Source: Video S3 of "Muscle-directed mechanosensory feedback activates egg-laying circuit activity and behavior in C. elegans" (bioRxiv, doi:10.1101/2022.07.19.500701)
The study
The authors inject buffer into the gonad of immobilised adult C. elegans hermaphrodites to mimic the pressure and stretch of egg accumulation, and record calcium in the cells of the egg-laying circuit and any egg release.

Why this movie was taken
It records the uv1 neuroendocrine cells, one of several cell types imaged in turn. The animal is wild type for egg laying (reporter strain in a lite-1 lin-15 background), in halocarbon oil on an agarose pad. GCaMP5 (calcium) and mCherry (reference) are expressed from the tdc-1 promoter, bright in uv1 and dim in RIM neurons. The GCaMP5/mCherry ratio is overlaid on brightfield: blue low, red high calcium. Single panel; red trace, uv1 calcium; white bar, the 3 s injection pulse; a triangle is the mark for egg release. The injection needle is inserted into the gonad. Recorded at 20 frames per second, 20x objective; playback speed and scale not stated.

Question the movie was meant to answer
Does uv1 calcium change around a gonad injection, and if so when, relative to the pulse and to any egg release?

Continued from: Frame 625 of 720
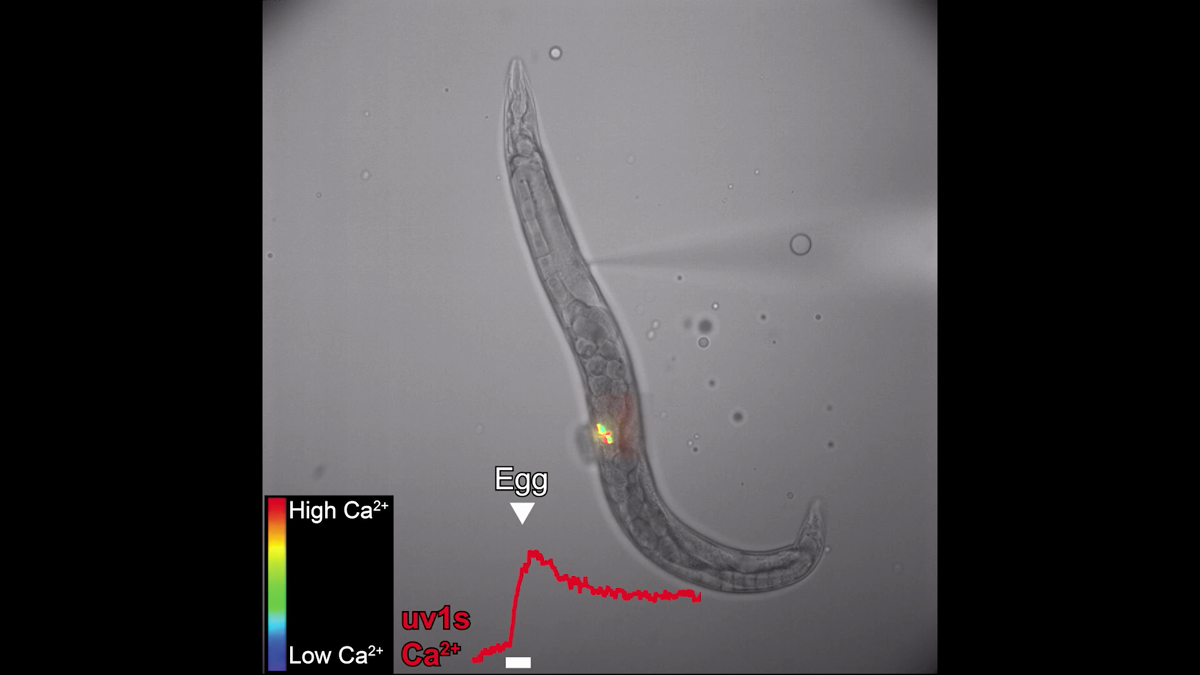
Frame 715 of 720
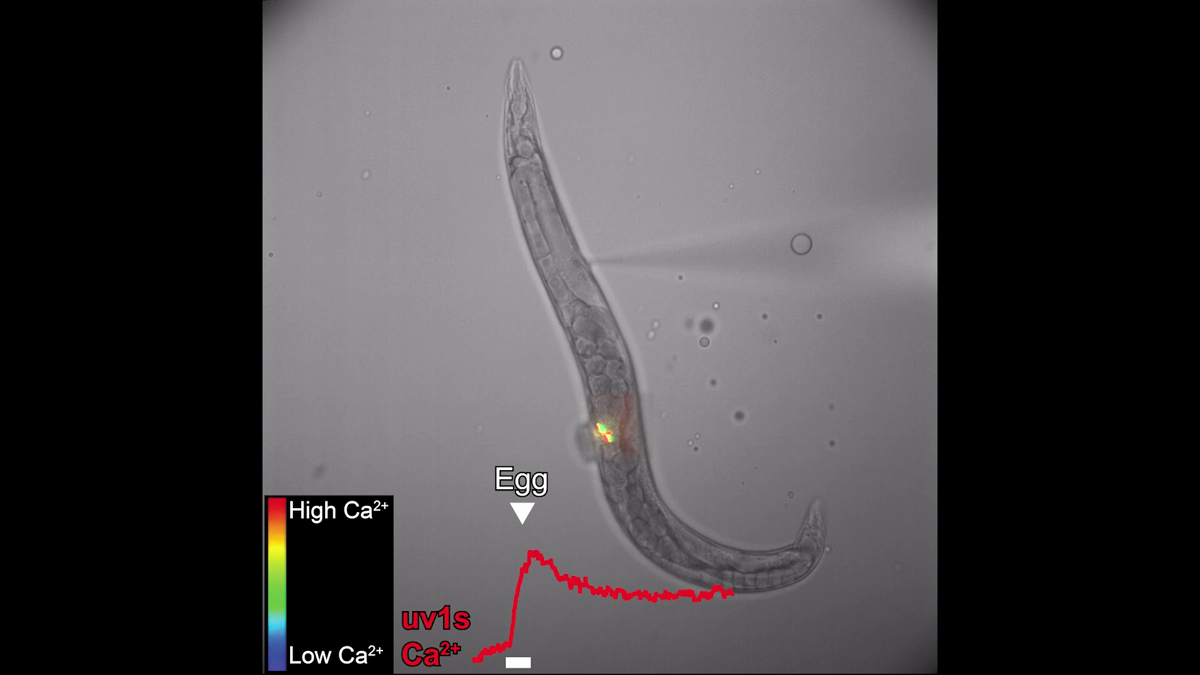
The uv1 cells end the recording with calcium still raised, and recovery has stopped: nearly three-fifths of the injection-evoked rise remains about 23 s after the pulse. Their GCaMP5/mCherry trace makes one small hump, about a second long and some 6% of the rise, then returns. The uv1 cells shift slightly sideways over the same moments, so movement explains it at least as well as a weak transient. A level or slightly rising tail argues further against slow clearance alone. It fits sustained calcium influx, probably under a lasting mechanical load, but also a slow baseline drift or unequal bleaching of the two reporters.

The embryos stay packed, the laid egg still rests at the vulva, and no second release is marked.

Overall, uv1 calcium rose steeply during the pulse and before the only egg release, stepped up again after it, then partly recovered. Egg passage was therefore not needed to start the response, although it may have enlarged it. One animal cannot separate direct stretch from vulval muscle pull or pressure from an egg inside, nor show that uv1 stopped further laying.

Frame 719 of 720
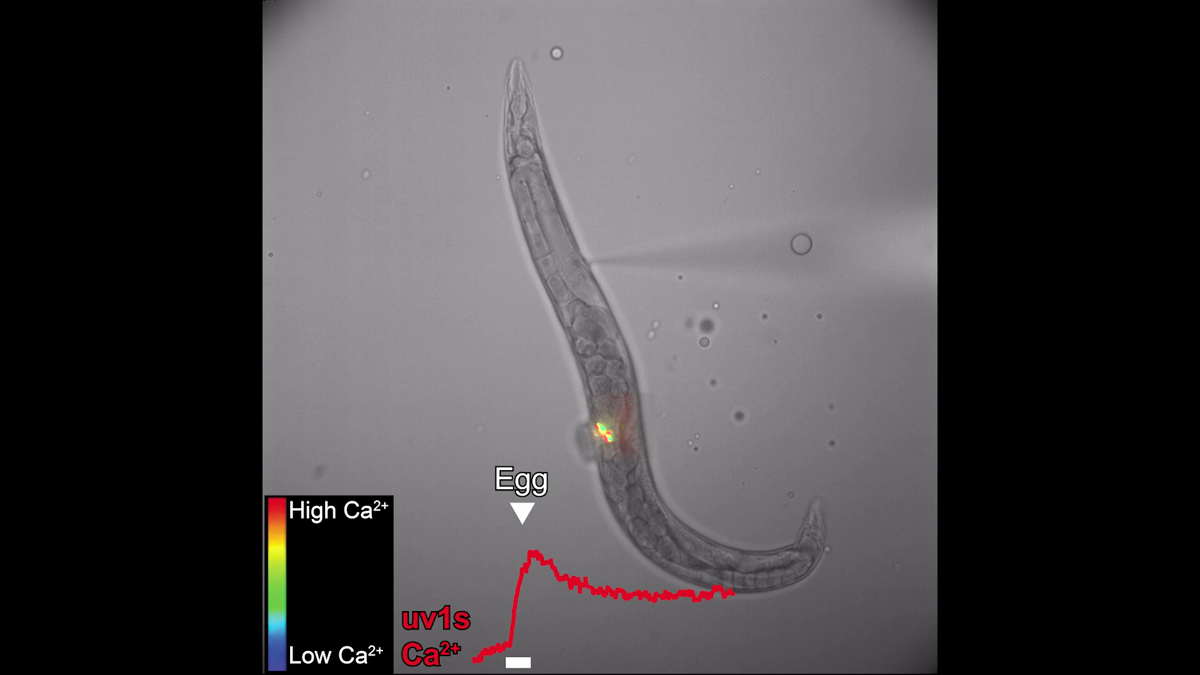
The uv1 cells do not visibly change over these last few frames, a fraction of a second by the bar's 3 s scale. Their GCaMP5/mCherry trace ends where it stood, with a little over half of the injection-evoked rise remaining. Small shifts in the pattern of middle and high ratios within the cells are no larger than frame-to-frame flicker, so they are not a new transient.

The egg-laying system stays quiet around them: the embryos keep their places, the single laid egg rests at the vulva and no second release is marked. So short an interval cannot separate sustained calcium influx under a lasting mechanical load from baseline drift, bleaching or a focus offset. The recording stops before uv1 returns to its pre-pulse level, so how long the elevation lasts remains unknown.

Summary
The uv1 cells sit where the uterus meets the vulva, so uterine filling, vulval muscle pull or a passing egg can deform them. In other work they release tyramine (PMC5142809) and inhibitory neuropeptides (PMC5398689) that restrain laying. Times here use the 3 s bar as ruler. At first embryos packed the uterus while uv1 calcium drifted slightly upward for about 4 s. Injection swelled the gonad arm at the needle and, within half a second, shifted embryos and the uv1 cells themselves. About 0.7-0.8 s after pulse onset uv1 calcium rose steeply, reaching about 85% of its peak by 2.4 s, when one egg emerged. It stepped up again, peaked around the end of the pulse, lost a little over a quarter of the rise over 4 s, then flattened from about 12 s after the pulse. Nearly three-fifths of the rise remained at the end, with the egg resting at the vulva and no second release. Stretch probably started the response, and a retained load may have sustained it.

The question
The uv1 cells did change calcium around the injection, and the movie answers the timing clearly for this animal. The steep rise began during the pulse, about 0.7-0.8 s after onset, and preceded the only egg release, at about 2.4 s, by about 1.7 s (frames 127 and 149). A smaller step followed release by about 0.4 s (frame 175), then partial recovery to a plateau (frames 265–719). This is earlier than in behaving animals, where uv1 transients begin with or just before release (PMC5142809). The cause is answered only partly. Completed egg passage was not needed to start the rise, but direct stretch, vulval muscle contraction and an egg pressing from inside cannot be separated. Muscle pull is a real candidate: in the companion dye-injection recording, vulval muscle calcium also rises after filling starts and before eggs emerge. Pre-pulse drift (frame 91), movement and focus limit the size estimate, and one animal cannot show how typical this is.

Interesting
1. The uv1 cells never return to baseline. Lasting deformation may keep channels open, giving a feedback signal that outlasts the egg. Confidence is low to moderate, because bleaching or a focus offset could contribute, and because in the companion dye-injected animal vulval muscle calcium fell while the injected volume still grew, so retained fluid does not hold calcium up in every cell type. Withdrawing fluid or removing the resting egg should lower a load-driven plateau; uninjected animals and calcium-insensitive GFP/mCherry would test the artefacts.

2. The uv1 rise has two steps, before and after release. Uterine stretch or muscle pull may drive the first and egg passage the second. Confidence is low to moderate, because the second step is only about a seventh of the rise, begins before the pulse ends and coincides with movement of uv1. Comparing injections with and without release, and with vulval muscles silenced, would test it.

3. The animal stays mechanically displaced after injection. The head extends forward, the posterior bend moves outward, and the embryos pushed toward the vulva spring back only about a third of the way before holding still. Retained volume may keep the animal pressurised, which would support the load explanation. Confidence is low to moderate, because posture and focus also shift. Midline length and uterine volume, measured in three dimensions alongside uv1 calcium, would test it.

